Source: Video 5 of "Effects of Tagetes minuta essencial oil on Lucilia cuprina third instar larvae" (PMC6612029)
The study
The authors place groups of 20 third-instar larvae (L3) of the Australian blowfly Lucilia cuprina in glass vials on filter paper impregnated with essential oil of Tagetes minuta (marigold) dissolved in acetone, at a range of concentrations, and examine them 6, 24 and 48 h after contact. Controls receive acetone only. Assays are run at about 27 °C and 70% relative humidity.

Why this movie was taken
It is one of a set comparing control and treated larvae at different exposure times. It is listed as the group treated with 1.59 μL/cm² (10%) oil, after 24 h of exposure. Larvae are filmed through a stereomicroscope, in natural colour with no fluorescent marker; there is a single round field of view on a black surround. Frame interval, real duration and scale are not given.

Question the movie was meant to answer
What do the larvae's movement, body colour and cuticle look like at this exposure time?

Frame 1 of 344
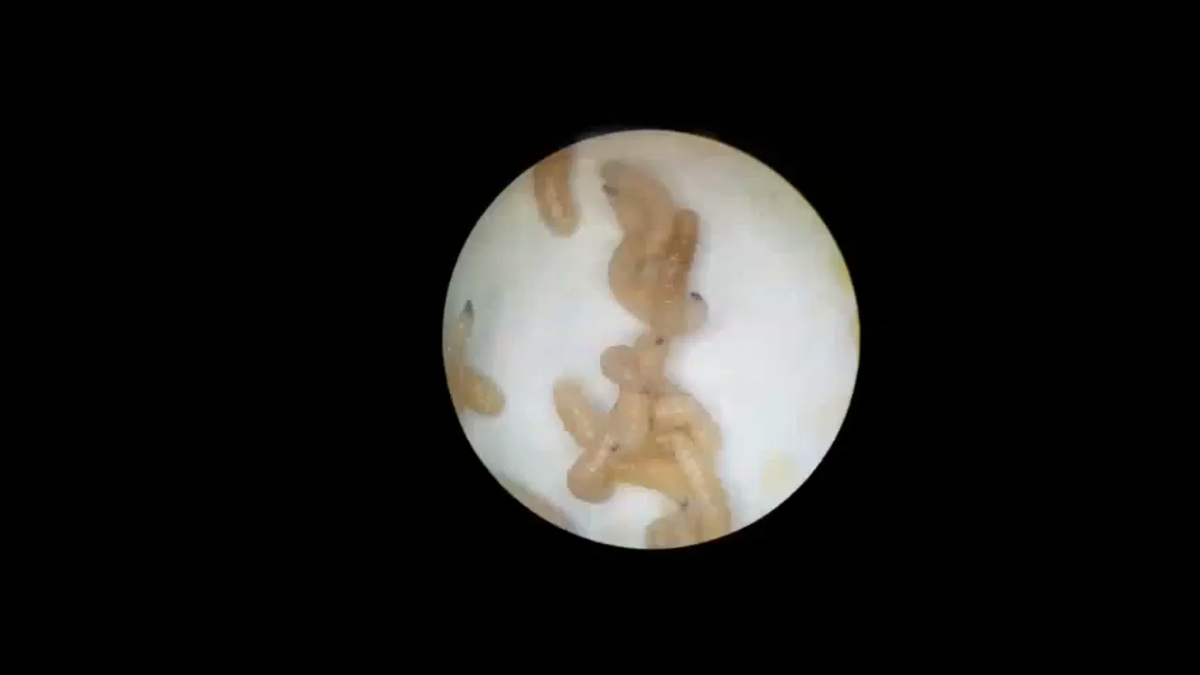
These are third-instar *Lucilia cuprina* larvae, headless maggots whose soft cuticle encloses pressurised haemolymph. Segmental muscles squeeze against this fluid skeleton, and nerve-cord rhythms normally drive peristaltic crawling while the mouth hooks grip the substrate. Air enters the tracheae mainly through paired spiracles at the blunt rear. The experiment asks whether *Tagetes* oil disturbs this system: its lipophilic terpenes could cross the cuticle or enter the spiracles as vapour, and in other insects such compounds disrupt neural signalling. Pigmentation matters too, because cuticle darkens by tanning at pupariation or by melanisation after damage.

At the start, the larvae still have larval form, with plump, elongated bodies, several bent and most heaped together. The tapered larva at the edge shows a dark tip, probably the mouth-hook skeleton, while small dark marks on other larvae are probably hardened spiracular plates or mouthparts. Most bodies are pale and translucent, so the body wall is not broadly melanised and no finished puparium is evident. One larva in the upper cluster and another near the edge look darker, which could mean early tanning, oil-related darkening, gut contents or overlap. The rounded outlines suggest retained turgor, but one frame cannot separate live posture from paralysis or death.

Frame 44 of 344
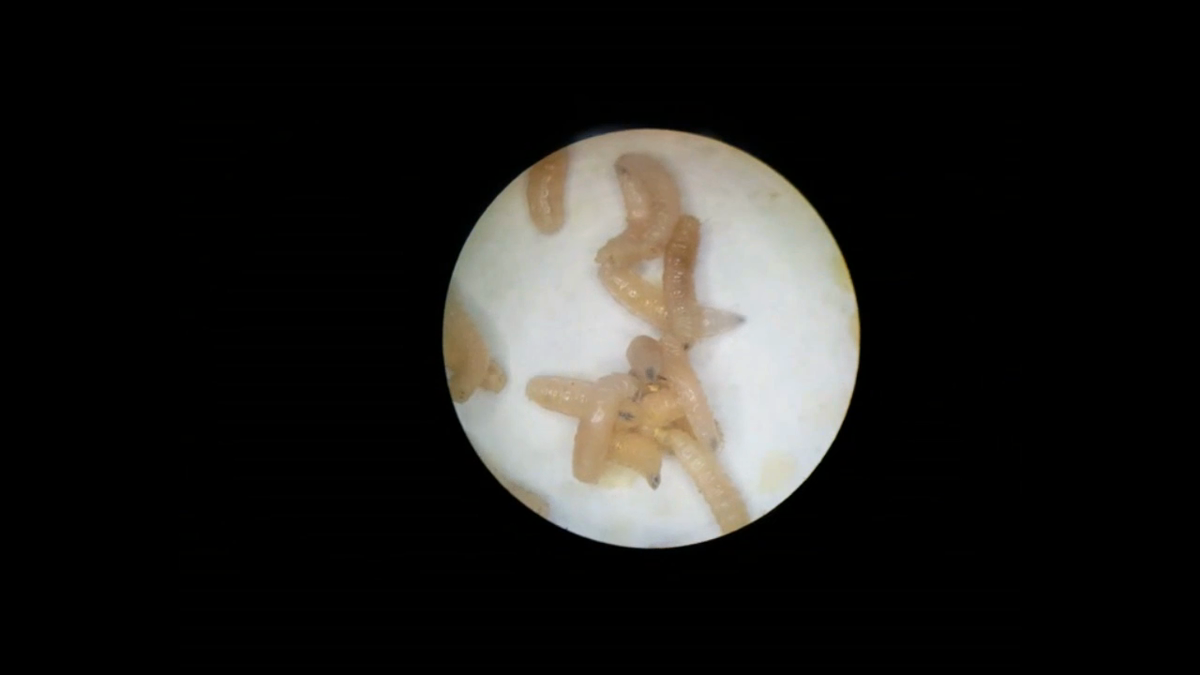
The larvae are alive, and their neuromuscular system still drives repeated bending, extension and withdrawal, which rules out general paralysis. The larva beneath the darker one unfolds from a curled posture and thrusts out its tapered, dark-tipped front end, probably as segmental muscles squeeze haemolymph forward. At the top of the group, another front end reaches outward and then pulls back, so retractor muscles work too. In the lower heap, heads swing in until several sets of hooks surround a small amber grain lodged among the bodies, probably probing or trying to feed on it; the paired dark marks travel with these mobile ends, so many are mouth-hook skeletons seen through clear cuticle rather than spiracles.

Most of this is head-end movement with little net travel, although larvae at the field edge do shift position. That could reflect clustering or oil-impaired crawling, and only controls could separate them. The darker larva barely changes shape and stays dark along its exposed upper body, making overlap a weaker explanation; early tanning or damage remains possible.

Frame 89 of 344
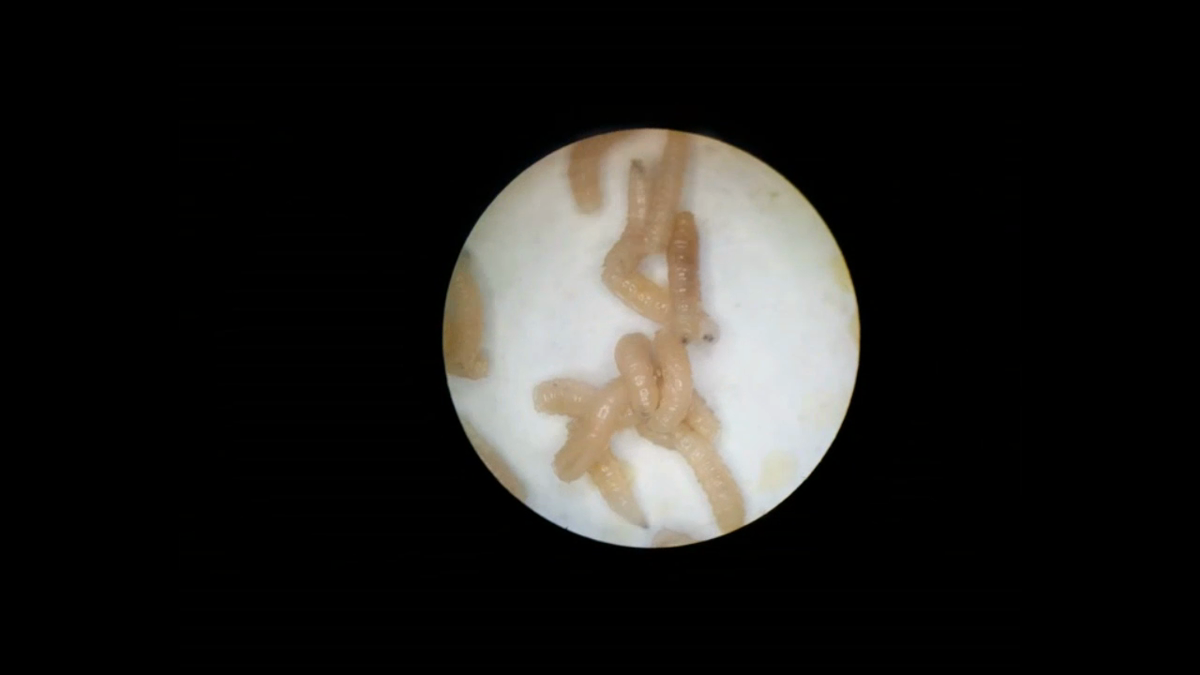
The larvae are using their haemolymph as a hydraulic skeleton: transverse muscles, which narrow each segment around its girth in fruit fly larvae (PMC6572865), probably squeeze the body thinner and longer, then longitudinal muscles shorten it. The curled larva at the top straightens early in the interval, and its front narrows as it reaches past the field edge, as expected of a nearly constant-volume body. A larva under the lower heap extends more gradually, its rear still among the others. The clear front beneath the darker larva holds its reach, swings aside, then draws in sharply, bringing two dark points into view, probably the paired mouth hooks seen nearly end-on. Extension and retraction therefore both still work, although most larvae remain bunched, and forward reaching has not yet become sustained crawling.

The darker larva only tilts and straightens slightly, perhaps pushed by its neighbours. Its rear is darkest, while its front stays pale and elongated. Pupariation usually contracts the body into a barrel, so this uneven colour makes that explanation weaker, without proving oil damage.

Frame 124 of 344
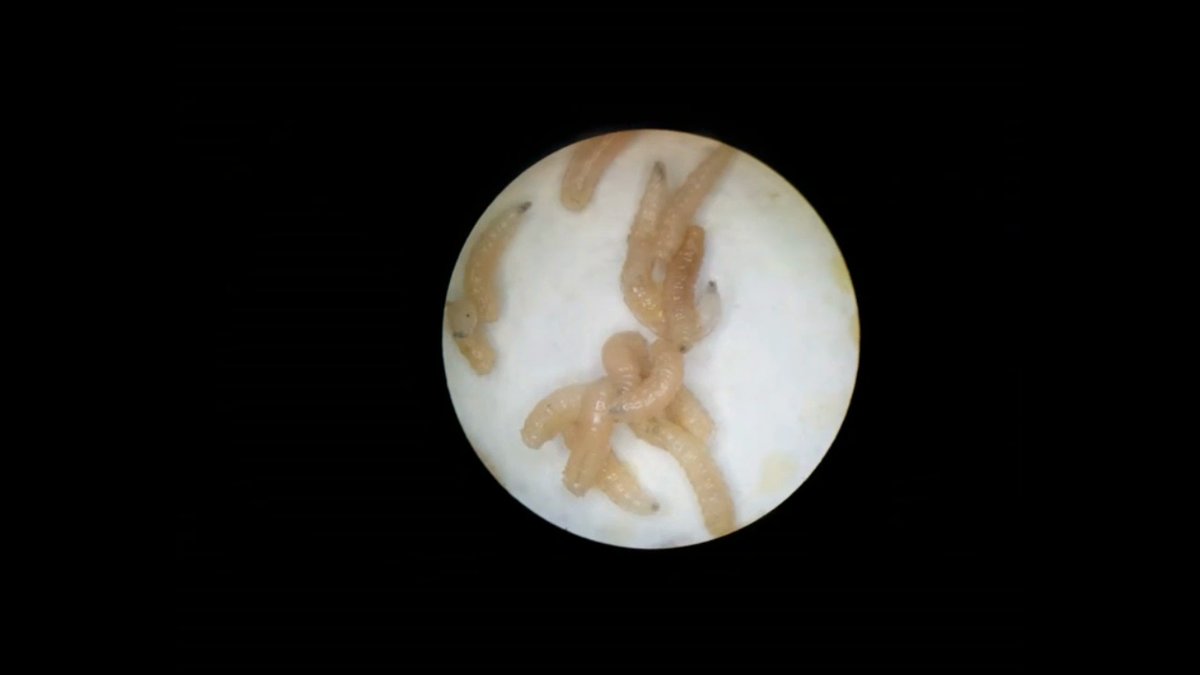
The larvae combine hydraulic reaching with steering, so the motor circuits can still drive one side of the body differently from the other. The clear front beneath the darker larva stretches into a thin probe, sweeps toward that larva's dark rear, then shortens and thickens beside it. This resembles head casting, which other fly larvae use to sample their surroundings; longitudinal muscles on the inner side of the bend are probably contracting. In the lower heap, one tapered front shortens to a blunt end, showing its mouth-hook skeleton through the cuticle, then lengthens again. Another reaches across a neighbour, hooks first.

Beside the heaps, a larva advances head-first into view, and a second clear front appears behind it. At least some individuals can therefore displace themselves, which qualifies my earlier doubt about crawling. The darker larva curves slightly while its hook-bearing tip stays nearly in place, so weak activity and passive pushing both remain possible. No new darkening is evident.

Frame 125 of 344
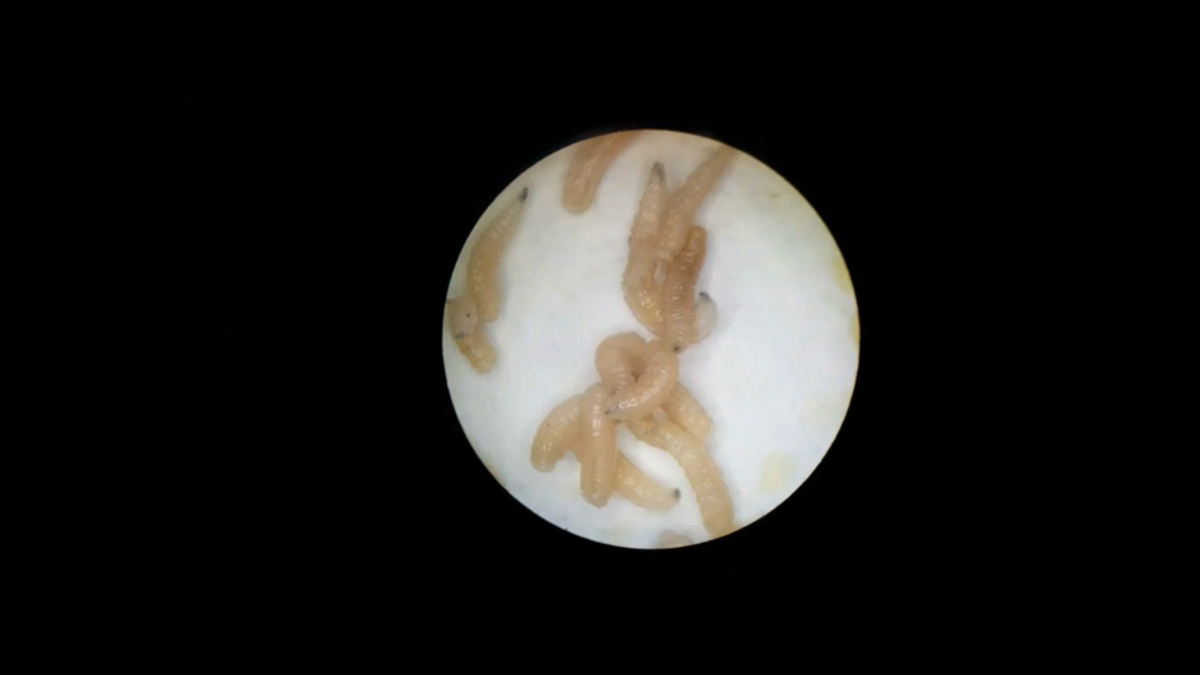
The larvae reposition both their front and rear ends in this step, so active movement is not limited to head casting. In the lower heap, a hook-bearing front pushes outward and curves back toward its tip, probably by shortening longitudinal muscles on the inner side of the bend. The blunt ends beside it, probably rears, swing together as the bodies turn. Their own muscles or the push of entangled neighbours could cause this. The larva at the side straightens and lengthens head-first while its rear stays nearly in place, consistent with hydraulic extension from an anchored rear.

The clear front beside the darker larva shortens and hooks toward it; the darker larva tilts only slightly, again fitting passive displacement. A blunt body end enters at the lower edge. Since about frame 63 the recording has mixed nearly repeated frames with larger steps, of which this is one, so these movements cannot be read as fast twitches or convulsions. Body colour is unchanged.

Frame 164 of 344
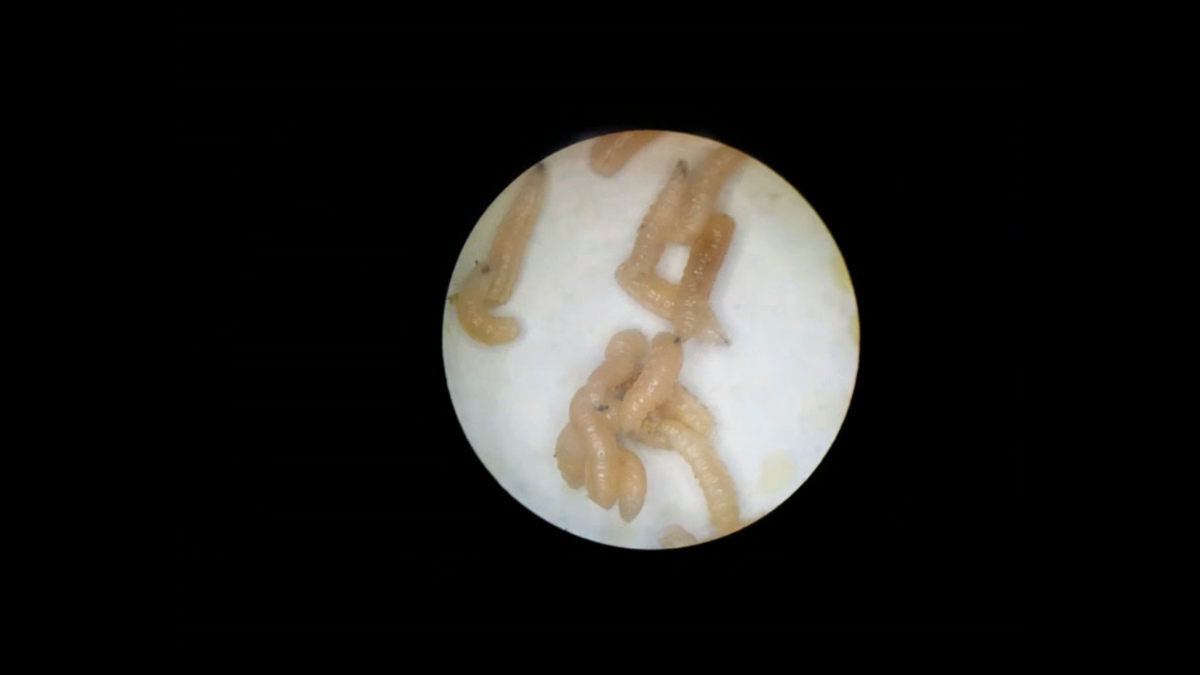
At least one larva now completes a crawling stride, so the motor circuits still coordinate whole-body peristalsis. The larva at the side stretches into a long, thin shape, then thickens and draws its rear forward, ending with both ends advanced. Another slides its blunt end, probably its rear, out past the field edge. Behind the side larva, its neighbour sweeps its hooks from one direction to nearly the opposite one, as in a sharp reorientation. In the lower heap, a hook-bearing front curls back and tucks in, so much of the effort there still goes into bending among bodies.

The clear front beside the darker larva stays hooked for most of the interval, then straightens late into a thin probe. The darker larva swings around its nearly fixed tip in step with its neighbours, which favours passive pushing, though slight late lengthening leaves weak activity possible. Its rear remains darkest; the other larvae do not visibly darken.

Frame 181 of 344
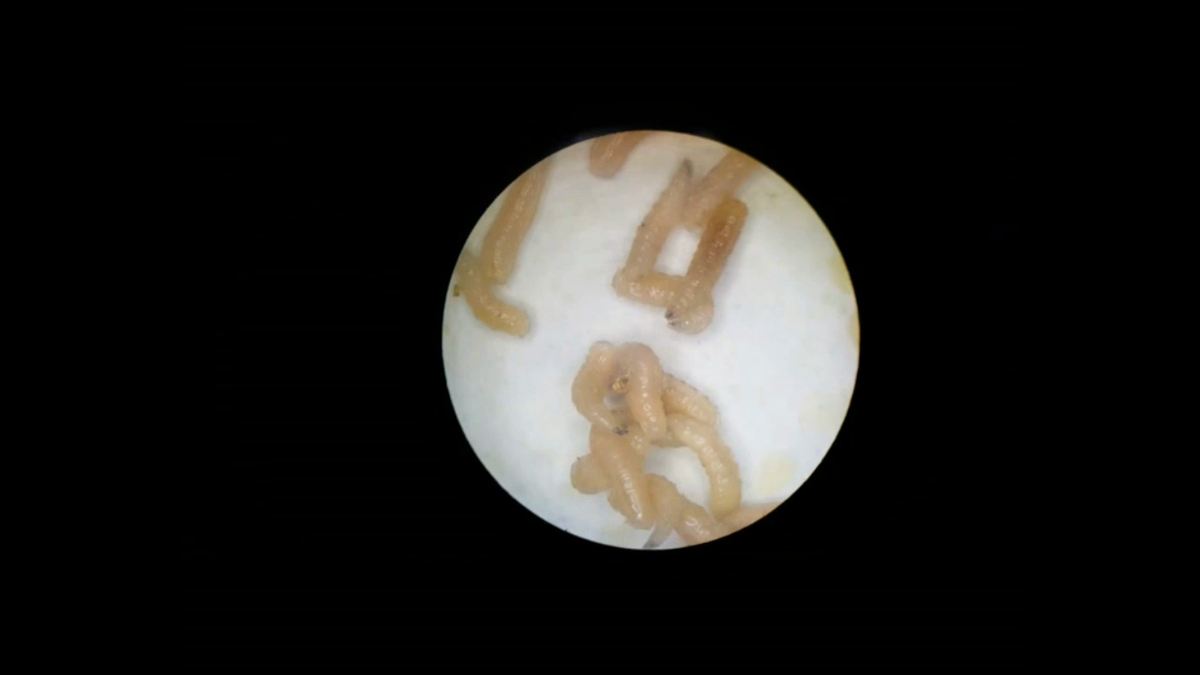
The larvae keep crawling and probing, and some appear to grip one another, which probably helps hold the heap together. The darker larva's hook-bearing tip stays against the blunt end of a larva in the lower heap for most of the interval; then they separate late, and the heap larva bends into an arch. Mouth-hook grip would explain this, though simple contact is possible. The darker larva moves away at almost unchanged length, which still favours passive dragging. Its clear neighbour shortens its thin probe and curls round until both sets of hooks lie together.

The side larva crawls on until its head leaves the field, and its neighbour straightens. At the bottom of the heap, a blunt end narrows into a dark-tipped front and reaches the field edge, again by hydraulic extension, as a larva pushes in beside it. An amber, lobed body in a gap within the heap resembles paired spiracles, but it sits between the larvae and is probably the grain that hooks gathered around earlier, so it is not a sign of cuticle damage. No larva visibly darkens.

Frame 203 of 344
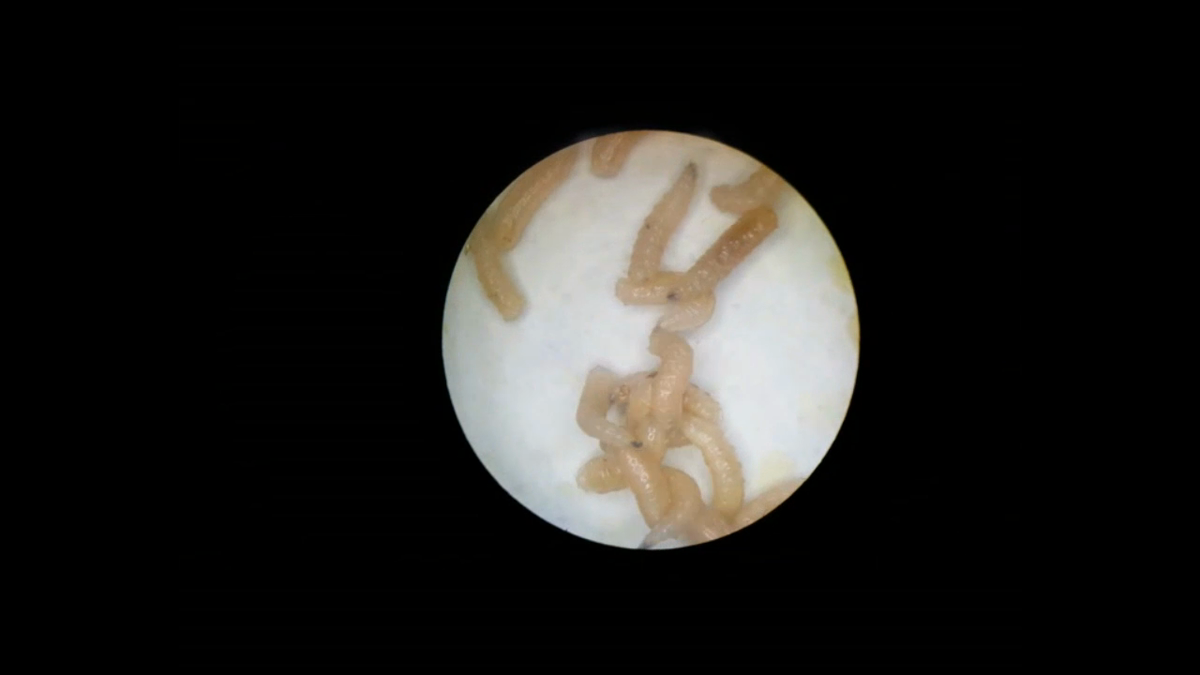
The larvae keep reaching, bending and steering. In the lower heap, the arched larva straightens and extends its blunt, probably rear, end toward the upper cluster, narrowing as a hydraulic body should. This end meets the clear front stretching out from beneath the darker larva, then bends sharply sideways while the clear front's hooks stay against it. Contact may trigger the bend, but it could also be spontaneous. At the bottom of the heap, the dark-tipped front swings abruptly to one side and then sweeps back more gradually, like a head cast.

Another heap larva keeps its hooks against the same neighbour while its body straightens and then kinks into an elbow. Longitudinal muscles are probably contracting unevenly behind an anchored mouth, which strengthens the case for mouth-hook gripping, though the hold itself is not visible.

The darker larva's rear swings outward late, at nearly constant length, as adjoining bodies shift, again fitting passive displacement. No larva visibly darkens, and none contracts into a puparium.

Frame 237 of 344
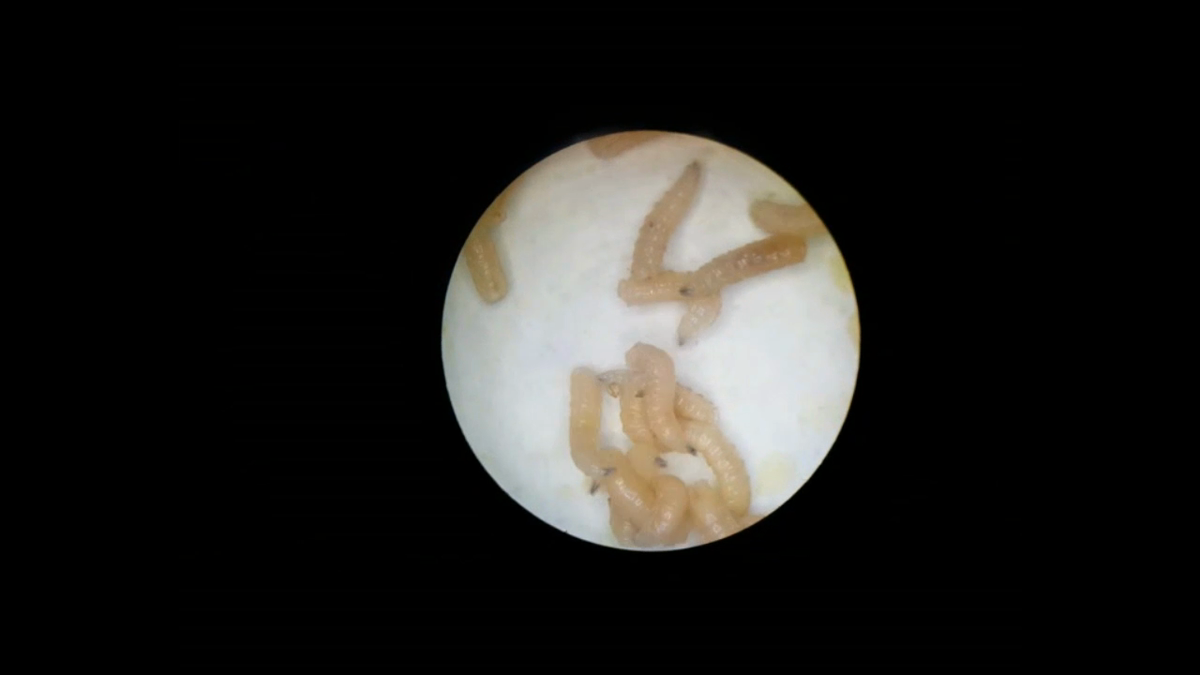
At least one heap larva pulls its rear in behind forward-placed hooks, as in the recovery half of a crawling stride. The formerly arched larva first straightens toward the upper cluster, its blunt rear still against the hooks of the clear front there, then parts from them, draws the rear back, shortens and thickens, and finally bends. Its own clear, hook-bearing front shows at the opposite end, against a neighbour. The clear front in the upper cluster, once free, uncurls and stretches out from beneath the darker larva. The elbow-bent larva keeps its hooks near the same neighbour while its rear swings out and then straightens, again suggesting an anchored mouth.

The bottom front curls into the heap, while larvae at the upper-left edge slide outward, so some travel continues. The hook-tipped larva in the upper cluster barely moves, showing uneven activity. The darker larva's rear swings late at unchanged length, still favouring passive pushing. No further darkening or puparium formation is evident.

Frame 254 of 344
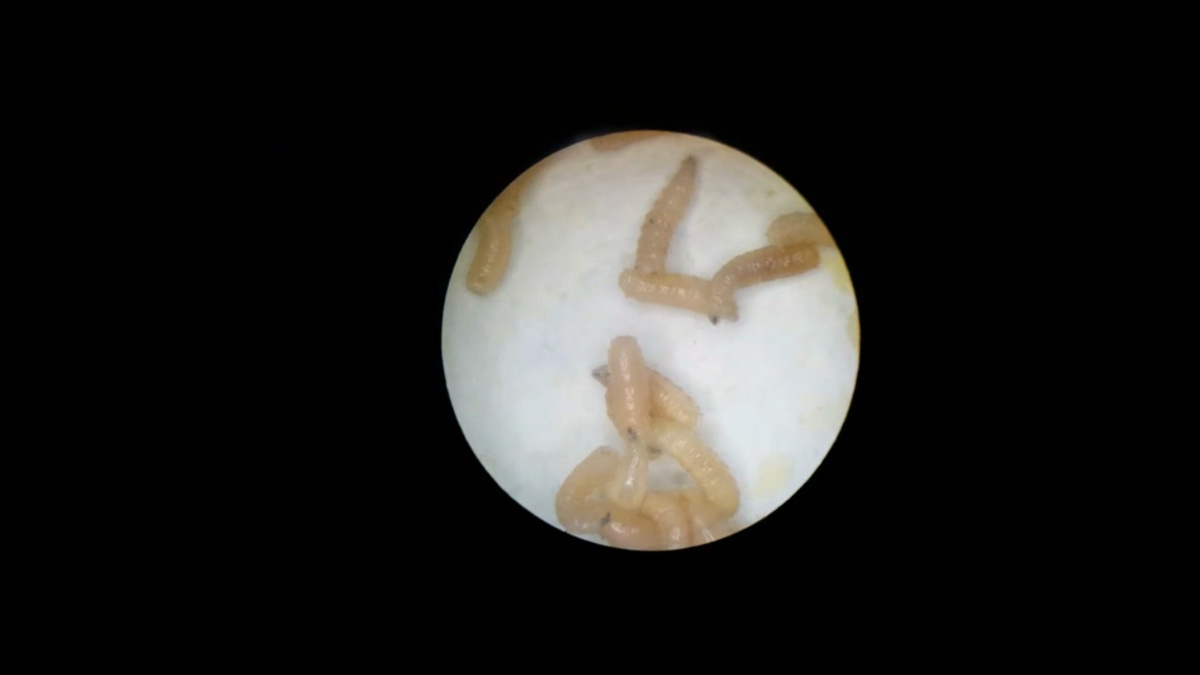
The larvae still combine hydraulic reaching with steering, and one now appears to anchor by its mouth while its body moves. In the lower heap, a short, blunt front pushes its hooks onto the pinker larva, then lengthens into a clear neck. The hooks stay against that neighbour while the body behind them swings round, supporting a mouth-hook grip, although contact alone is possible. The front probably looks clear because fat body and gut contents lie farther back. Meanwhile, the elbow-bent larva curls its raised rear steadily inward until the rear meets the heap, probably by shortening the longitudinal muscles on its inner side.

In the upper cluster, two hook-bearing fronts cross late. The pale neighbour shortens its clear front and draws it back toward the crossing, while the darker larva's hooks, until now resting on that neighbour, slide across it and past its far side. The darker larva's neck bends sharply as its rear shifts outward. A bend so near its own head probably needs its own muscles, so my passive-pushing reading is now weaker. Body colour is unchanged.

